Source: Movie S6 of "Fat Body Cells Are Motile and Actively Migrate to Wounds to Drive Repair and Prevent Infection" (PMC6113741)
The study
The authors use live imaging of fat body cells, the fly equivalent of vertebrate adipocytes, in living Drosophila pupae to examine their behaviour, both in normal development and after laser wounding of the skin. In early pupae the fat body normally dissociates into single large cells, which are then redistributed in the body cavity.

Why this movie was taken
It tests the role of myosin II in these cells. Two pupae are shown side by side, filmed in the dorsal abdomen; no wound is mentioned. Left: control (w67 background). Right: a pupa expressing a dominant-negative, YFP-tagged Zipper (myosin II heavy chain) in fat body cells through Lpp-Gal4. Red is Tomato (UAS-rd-Tomato), marking fat body cells in both panels; yellow is the DN-Zip-YFP protein, right panel only. The printed clock (hours:minutes:seconds) runs from 0 to 1 h over 31 frames, so about 2 min per frame. Scale bar 20 µm. Pupae in the study were generally 16-18 h after puparium formation; the exact age here is not stated.

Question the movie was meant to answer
How do fat body cells behave over an hour with and without the dominant-negative myosin, and do the two panels differ?

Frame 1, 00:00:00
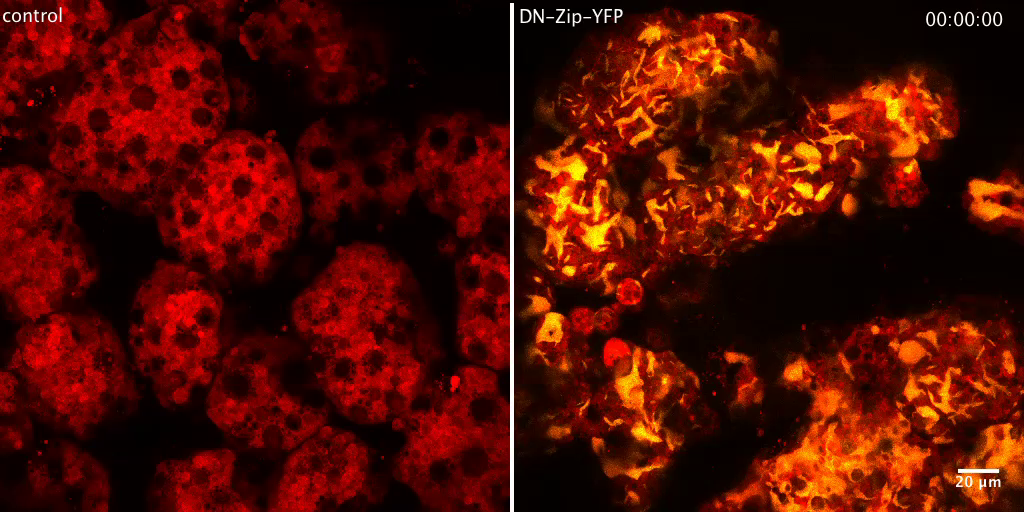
Fat body cells, the fly's adipocytes, store lipid and protein and secrete into the haemolymph. In early pupae the larval tissue sheet breaks up into single large cells that are redistributed through the body cavity. Myosin II could matter here because its filaments, built from the heavy chain Zipper, pull on actin beneath the membrane. Such contraction could round a cell, deform it or help it move. Dominant-negative Zipper should interfere with the endogenous motor, so the test is whether these cells still change shape and position without normal contractility.

The control cells already look largely dissociated: most are rounded or oval, roughly 60-95 µm long, with dark, presumably haemolymph-filled spaces between many of them, though some still touch. Tomato fills their cytoplasm around round, unlabelled inclusions, probably mostly lipid droplets, although a nucleus could look similar.

The DN-Zip cells already differ. They lie in larger, irregular masses whose individual borders are hard to trace, and DN-Zip-YFP is concentrated in jagged strands and patches through the cell interior, perhaps aggregates or cytoplasm squeezed between stored inclusions. Small, round Tomato-positive bodies nearby may be cell fragments or haemocytes that have engulfed them. The masses could reflect incomplete separation or mere crowding, and one frame cannot reveal motility.

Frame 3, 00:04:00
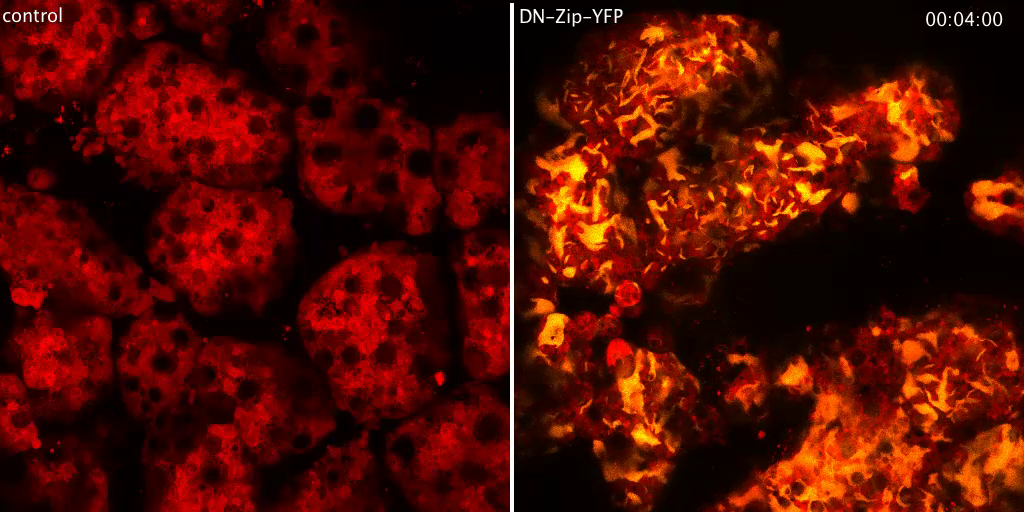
The control fat body cells are changing both position and shape within minutes, so they are not passively parked after dissociation. The large upper cell stays about 95 µm long but swings its long axis round, and its centre shifts about 27 µm, two-thirds of it in the second two minutes. Its lower neighbour moves about 20 µm in a different direction, in two similar steps, and a cell at the edge extends a tapered lobe into the space between cells. These differing directions argue against drift of the whole pupa. Cortical actomyosin contraction probably drives the deformation, though haemolymph flow or pushing by neighbours could contribute, and tilting or sinking through the focal plane would also alter outlines.

The DN-Zip cells barely move: their masses and even individual YFP strands keep their arrangement. That fits a need for myosin II, but does not prove it, because incomplete separation or crowding could also hold these cells in place. The strands' persistence suggests a stable interior with little cytoplasmic rearrangement over these four minutes.

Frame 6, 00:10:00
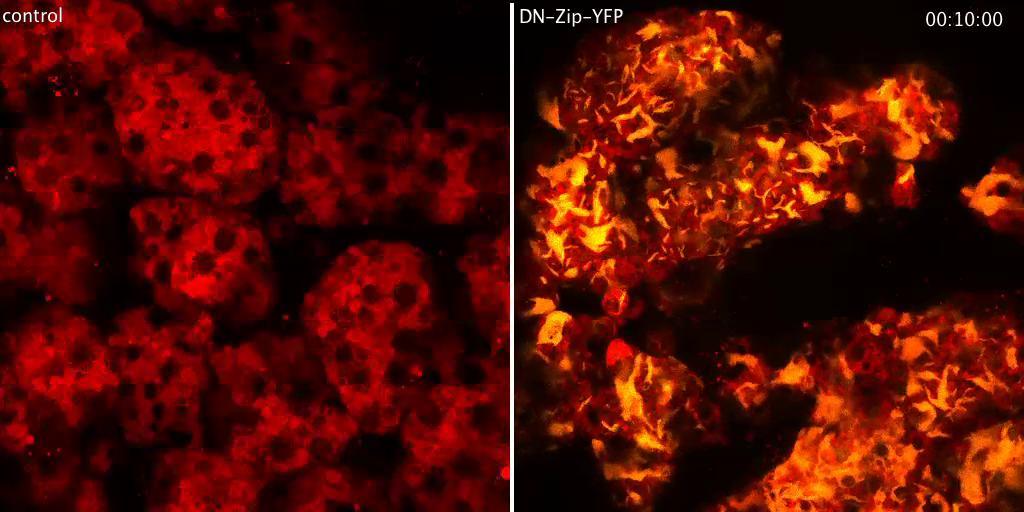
The control fat body cells keep deforming and rearranging over these six minutes. The large upper cell, elongated at first, becomes shorter and deeper, while its lower neighbour changes from nearly round to flat-topped and angular as a narrow gap opens between them. The tapered lobe of the cell to their left disappears, and another cell gradually fills the haemolymph space beside the upper cell. It is faint when first seen, so it may be rising from a deeper layer rather than migrating sideways. Inclusions also change arrangement inside the cells, through cytoplasmic flow, rolling or a changing optical section. These reversible shape changes fit cycles of cortical contraction and relaxation, though no actomyosin is labelled here.

The DN-Zip masses keep almost the same outlines and YFP-strand pattern. Only small bodies and the fragment-like piece at the edge shift or reshape slightly, so the surroundings are not wholly rigid. This strengthens the contrast, but not yet the distinction between lost contractility and physical confinement.

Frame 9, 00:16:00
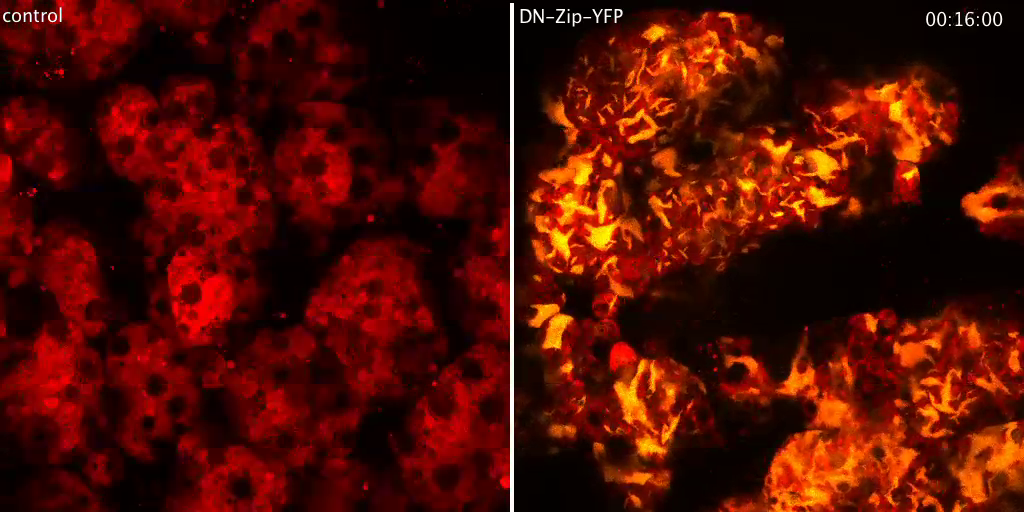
The control fat body cells can hold a shape for minutes and then deform abruptly. The large upper cell stays broad and rounded until 14 minutes. By 16 minutes two rounded lobes stand out at its far end, while Tomato-filled cytoplasm reaches down to its lower neighbour, closing the gap and opening haemolymph space beside it. A local rise in cortical tension, squeezing cytoplasm into weaker regions, could produce such lobes this fast. A second cell moving into the optical section could also contribute, since the borders are now blurred. The lower neighbour contains a bright, sharply bounded region within a dimmer outline, so what I treated as one cell may be two overlapping cells, and its earlier flattening is less certain.

The DN-Zip masses still keep their outlines and YFP strands. Between them, a small fragment-like piece extends a thin projection by 14 minutes that persists at 16, so local reshaping occurs without mass rearrangement.

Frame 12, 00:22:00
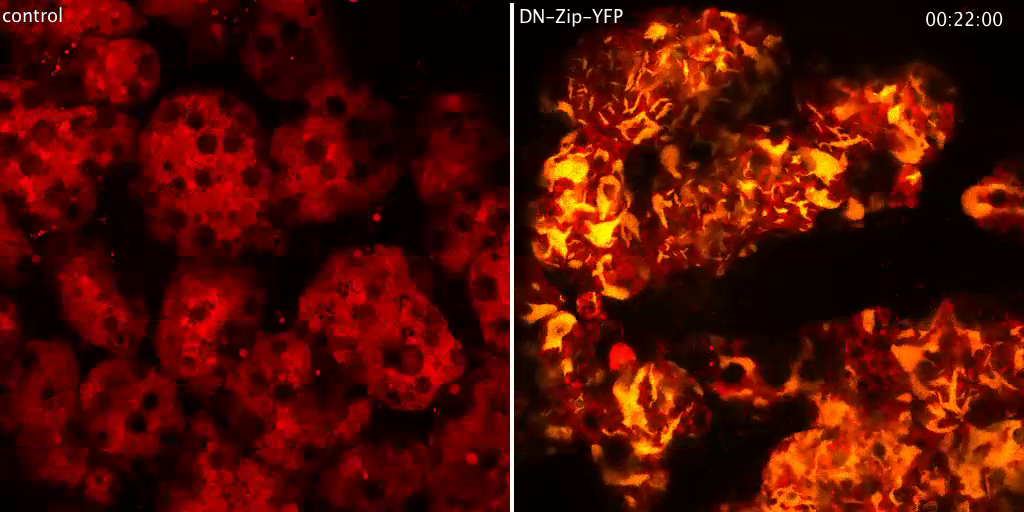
The control fat body cells recover compact shapes as readily as they lose them. The large upper cell stretches obliquely by 18 minutes, shows a dimmer second lobe again at 20, then rounds up by 22 as the contact with its lower neighbour narrows and haemolymph space largely reopens between them. Recovery within minutes suggests that cortical tension is being redistributed, probably by actomyosin. Meanwhile, a rounded cell comes into view above, and a cell across the space sharpens and spreads abruptly in the last two minutes, so movement through the optical section adds to the apparent change. The lower neighbour's bright region now blends into its surrounding oval, which makes one cell cut unevenly by that section as plausible as two overlapping cells.

The DN-Zip masses stay in place, and the small piece's projection fades, but they are not frozen. The lower-right mass raises a blunt, Tomato-positive peak into the open haemolymph space, roughly 5-10 µm high by 22 minutes, while strands in the left-hand mass curve or merge and YFP begins to collect at its lower tip. These are slow changes in a part of a mass, from residual force, passive stretching or a shift in depth, without a cell travelling.

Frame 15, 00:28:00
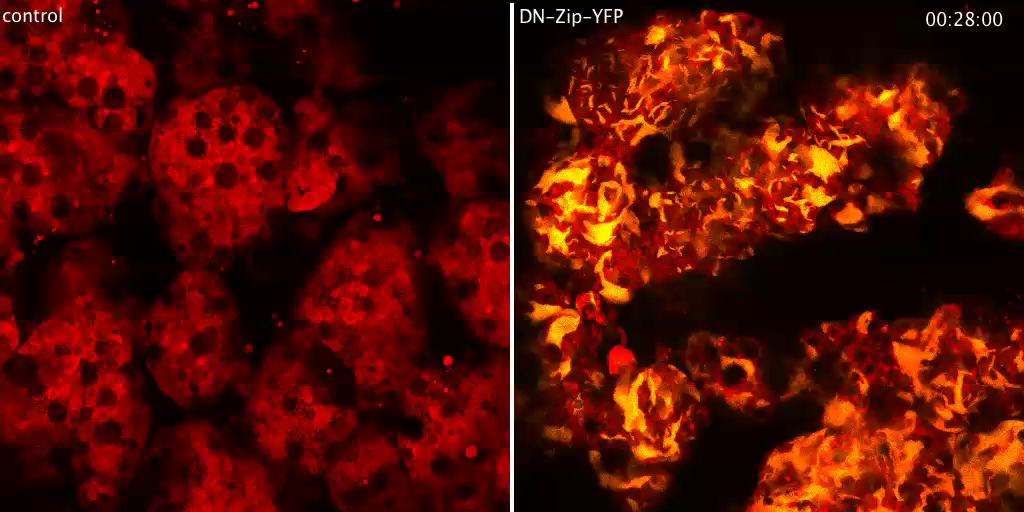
The control fat body cells keep rearranging, with neighbours changing shape independently. The large upper cell broadens against the cells beside it at 24 minutes, then regains a clear border and becomes an oval tapering toward its lower neighbour by 28. That neighbour becomes a smooth, upright oval with haemolymph around it, favouring one unevenly sectioned cell over two overlapping ones. The narrow cell to its left broadens by 26 minutes and then lies lower, while the large cell to its right loses its lower extension within two minutes. Cortical contraction could drive these changes, but cells tilting or changing depth probably contribute. A bright, sharp-edged lobe appears beside the upper cell by 28 minutes, possibly a protrusion or another cell entering focus.

The DN-Zip masses stay put. Most strands in the upper masses can still be followed, while those beneath the lower-right peak thicken and join into a broader patch. The small hollow piece between the lower masses keeps its ring shape as its link toward the lower-right mass fades, and a dark space in the upper mass becomes clearer. Slow change at a free edge, with haemolymph space open beside it and yet no travel, makes crowding alone less convincing, although adhesion could still hold these cells together.

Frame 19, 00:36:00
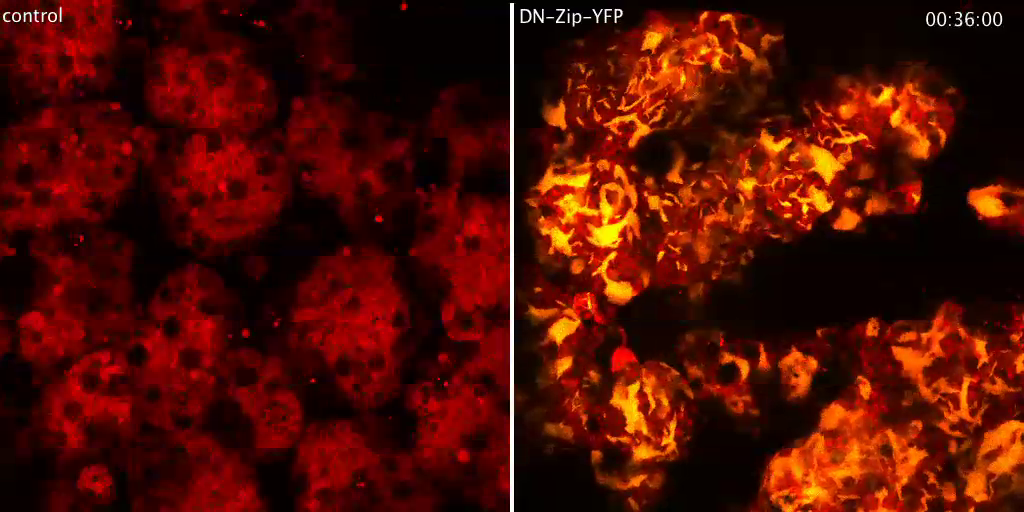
The control fat body cells keep exchanging places in depth as well as deforming. The large upper cell widens against its right-hand neighbour by 30 minutes, then rounds up by 32-34. Above it, a cell that is barely visible at 32 minutes becomes a clear, rounded neighbour by 36, probably entering from another depth because it sharpens in place. The bright lobe I called a possible protrusion joins the right-hand cell as that cell spreads, so it more likely belonged there. The large cell farther right rounds, then lengthens again by 36 minutes. Repeated rounding and stretching fits cortical contraction, with contacts and fluid flow possibly contributing.

The DN-Zip masses remain in place with most YFP strands preserved, but small bodies beside them change. A curved YFP-positive strip near the lower mass becomes a compact body between 32 and 34 minutes, and the ring-like piece at the edge loses its hollow by 36. These could be fragments rounding up, haemocytes carrying engulfed material, or focal changes.

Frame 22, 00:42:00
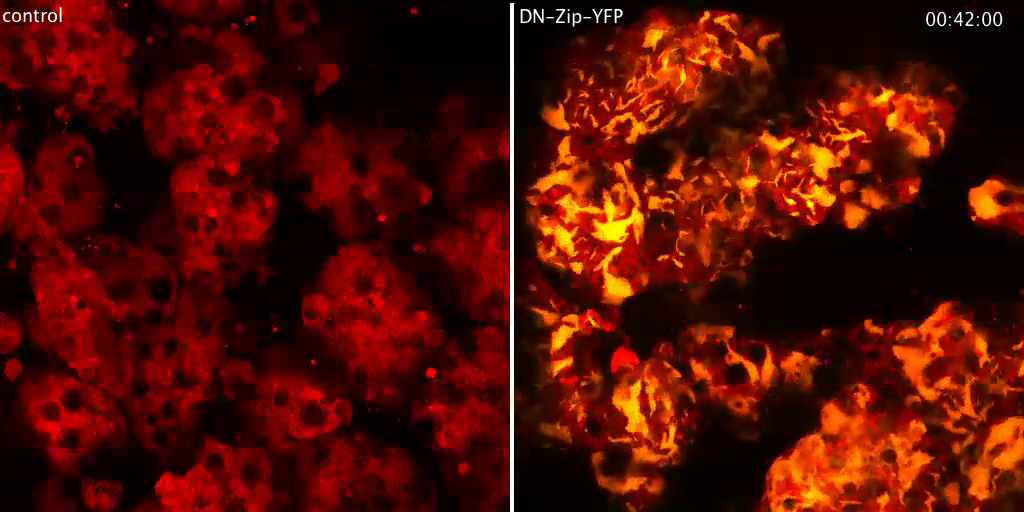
The control fat body cells both reshape and rearrange, opening a new haemolymph space between neighbours. The rounded cell above the large upper cell grows a cluster of small bright lobes along one side at 38 minutes. They lose definition by 40, as that cell widens toward its neighbour. These could be blebs, where pressure from cortical contraction pushes out weakly held membrane, although attached haemocytes could look similar and later work saw only rare, small blebs on these cells (PMC12148041). The large upper cell then becomes much narrower, mostly between 40 and 42 minutes, as the cell to its left becomes a small, dim oval. Some of that apparent shrinkage probably reflects cells leaving the optical section, since cell volume is unlikely to fall this fast. Farther right, another cell rounds at 38 minutes, then stretches obliquely.

The upper DN-Zip masses stay put, but the lower-right mass reshapes. Its peak broadens into a rounded dome by 42 minutes, with smooth YFP-rich material along the edge where separate strands lay. The hollow piece beside it broadens while its compact neighbour fades, and the edge piece regains a hollow. This is slower than control deformation and the dome's base stays in place, so it could be passive rounding, residual contraction or a change in depth.

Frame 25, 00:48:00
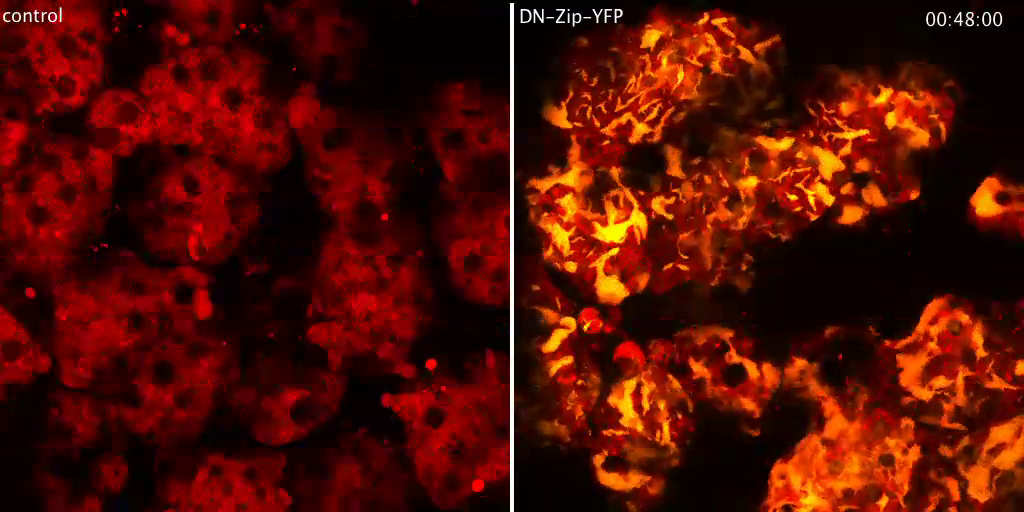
The control fat body cells regain breadth as quickly as they lost it. The narrowed upper cell widens by 44 minutes and is rounded by 48, with haemolymph separating it from its lower and left-hand neighbours. The dim left-hand cell also broadens and brightens, mostly by 46 minutes. This rapid return supports the idea that the apparent shrinkage was partly a change in depth, though rounding could also reflect renewed cortical tension. A rounded lobe beside the cell above sharpens at 46 minutes and lies against that cell by 48; it may be a protrusion or another cell's tip. A short, bright finger also stands out at the edge of the lower cell group by 48 minutes, perhaps a bleb.

The upper DN-Zip masses again stay put, but the lower-right mass divides visually. The Tomato-rich, YFP-poor region beside its dome fades, mostly by 46 minutes, leaving a dark space, so the dome stands apart as a rounded body; YFP-positive material meanwhile bridges the hollow piece to what remains of the mass. A region sinking out of the optical section, or a cell slowly rounding away from its neighbours, could produce this. A second small Tomato-rich body also becomes clear near the lower-left mass. None of the large bodies travels far.

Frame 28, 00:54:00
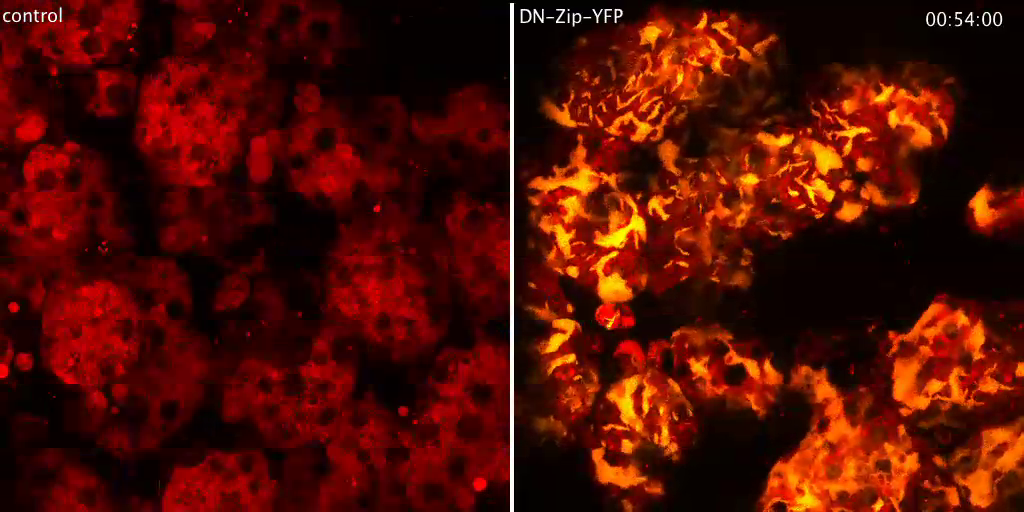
The control fat body cells round up, change depth and separate within minutes. The cell above the large upper cell becomes a smooth-edged, rounded body by 50-52 minutes, then an upright oval by 54. As it rounds, the upper cell dims steadily beneath its lower edge, so it is probably slipping deeper or being overlapped rather than shrinking. To the right, two joined cells part by 50 minutes and the lower one rounds, while a clear haemolymph channel opens beside the left-hand cell by 54. Cortical actomyosin tension could round these cells and help pull contacts apart, though tilting contributes. The finger on the lower group becomes a knobbed taper at 50 minutes and is gone by 52; that short life fits a retracting bleb, but it could also have left the optical section.

The upper DN-Zip masses stay in place with many strands still traceable. The lower-right body keeps its rounded outline while the dark gap beneath it widens. A small Tomato-rich body carrying a YFP-positive bar moves about 11 µm across the space toward the left-hand mass, farther than any large DN-Zip cell moves here. The bar would suit a haemocyte that has engulfed fat body material, or a cell fragment, and its movement shows that the space itself is not blocked.

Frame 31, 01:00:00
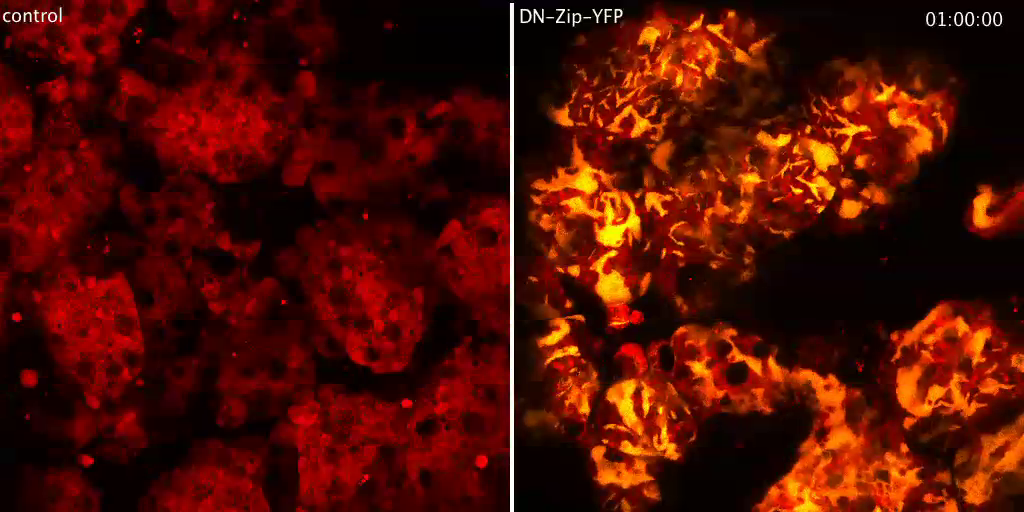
The control fat body cells are still deforming as the hour ends. The rounded cell above the large upper cell changes from an upright oval to a broad transverse one, mostly after 56 minutes. The right-hand cell rounds up by 58 minutes, then stretches obliquely within two minutes and ends in a smooth, bright lobe, as if cortical contraction drove cytoplasm toward one end. Tilting could add to this. A small cell between them curves around a dark hollow at 56-58 minutes, then looks broken up by 60, probably as its section changes.

The upper DN-Zip masses keep their positions, although YFP strands in the left-hand mass merge into a brighter patch, and the small Tomato-rich body flattens against that mass beside a second one. The lower-right body is now a rounded cell-like form set off by dark gaps. Over the hour, control cells repeatedly reshape and shift while DN-Zip cells change slowly and hardly travel, supporting a need for myosin II. With one pupa each, incomplete separation, adhesion or effects of DN-Zip accumulation remain possible. Published tracking of these cells attributes their swimming to actomyosin waves and found 50-64% slower movement with dominant-negative Zipper (PMC12148041); waves are not resolved here.

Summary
Fat body cells are the fly's adipocytes, large and full of storage inclusions. In the control, mostly separate cells, about 60-95 µm long, lie in haemolymph-filled space and reshape within minutes. The large upper cell swings its long axis and shifts about 27 µm by 4 min, shows two lobes at 16 min, rounds by 22 min, tapers by 28 min, narrows by 42 min and regains breadth by 48 min. Neighbours change independently, and gaps between them open and close until 60 min. Cells also enter and leave the optical section, so some apparent narrowing or exchange is movement in depth and identities are not always secure. Myosin II pulling on cortical actin probably powers much of this, although neither is labelled in the control.

DN-Zip cells begin in irregular masses, and the upper masses keep their places for the hour. Many of their YFP strands can be followed, but they shift and thicken, most of all in the left-hand mass, where YFP also collects at the lower tip. The lower-right mass changes more: it raises a blunt peak by 22 min, which becomes a dome by 42 min and a rounded body standing apart by 48-60 min, while the hollow piece beside it broadens. So DN-Zip cells are slow rather than frozen.

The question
The panels differ clearly: control fat body cells repeatedly deform, shift and rearrange, whereas DN-Zip cells largely stay put. Over each 4-8 min interval the control Tomato pattern correlates with itself at only about 0.5, against about 0.9 in DN-Zip. The movie only partly answers why. Reduced motility fits loss of myosin II force, but the DN-Zip cells already look clumped at the start, so incomplete separation, adhesion or damage from the expressed protein could also hold them. One pupa per condition is shown, and haemolymph flow or depth changes may move control cells. Later tracking in many pupae supports active, actomyosin-driven swimming: neighbours move independently, and dominant-negative Zipper slows them by 50-64% (PMC12148041). No directed travel or contractile wave is resolved here.

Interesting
1. DN-Zip-YFP forms jagged strands and patches, some of which can be followed for an hour while others merge or thicken. They could be slowly changing aggregates or cytoplasm squeezed between inclusions; I am unsure which. Lipid dye, an actin marker and FRAP would separate these, with a neutral YFP protein as control.

2. Small, round Tomato-positive bodies lie beside DN-Zip cells and among control cells from the start; no reliable increase could be shown. One in the DN-Zip panel carries a YFP-positive bar and moves about 11 µm between 48 and 54 min. They could be fat body fragments or haemocytes that engulfed them. A haemocyte marker with volumetric imaging would test this, and free bodies could also report haemolymph flow.

3. Control cells show short-lived lobes and fingers, such as the two-lobed form at 16 min, the lobe cluster at 38 min and the finger at 48 min that is gone by 52. The large two-lobed form resembles the actin-rich waist seen squeezing an unwounded fat body cell in another movie of this study, and belt-like squeezing that makes cell ends bulge has been described (PMC12148041). The small ones may be pressure-driven blebs, with low confidence because focus changes and that work saw blebs only rarely. Fast z-stacks with membrane, actin and myosin markers would show whether membrane leads and cortex refills, and whether DN-Zip suppresses both.

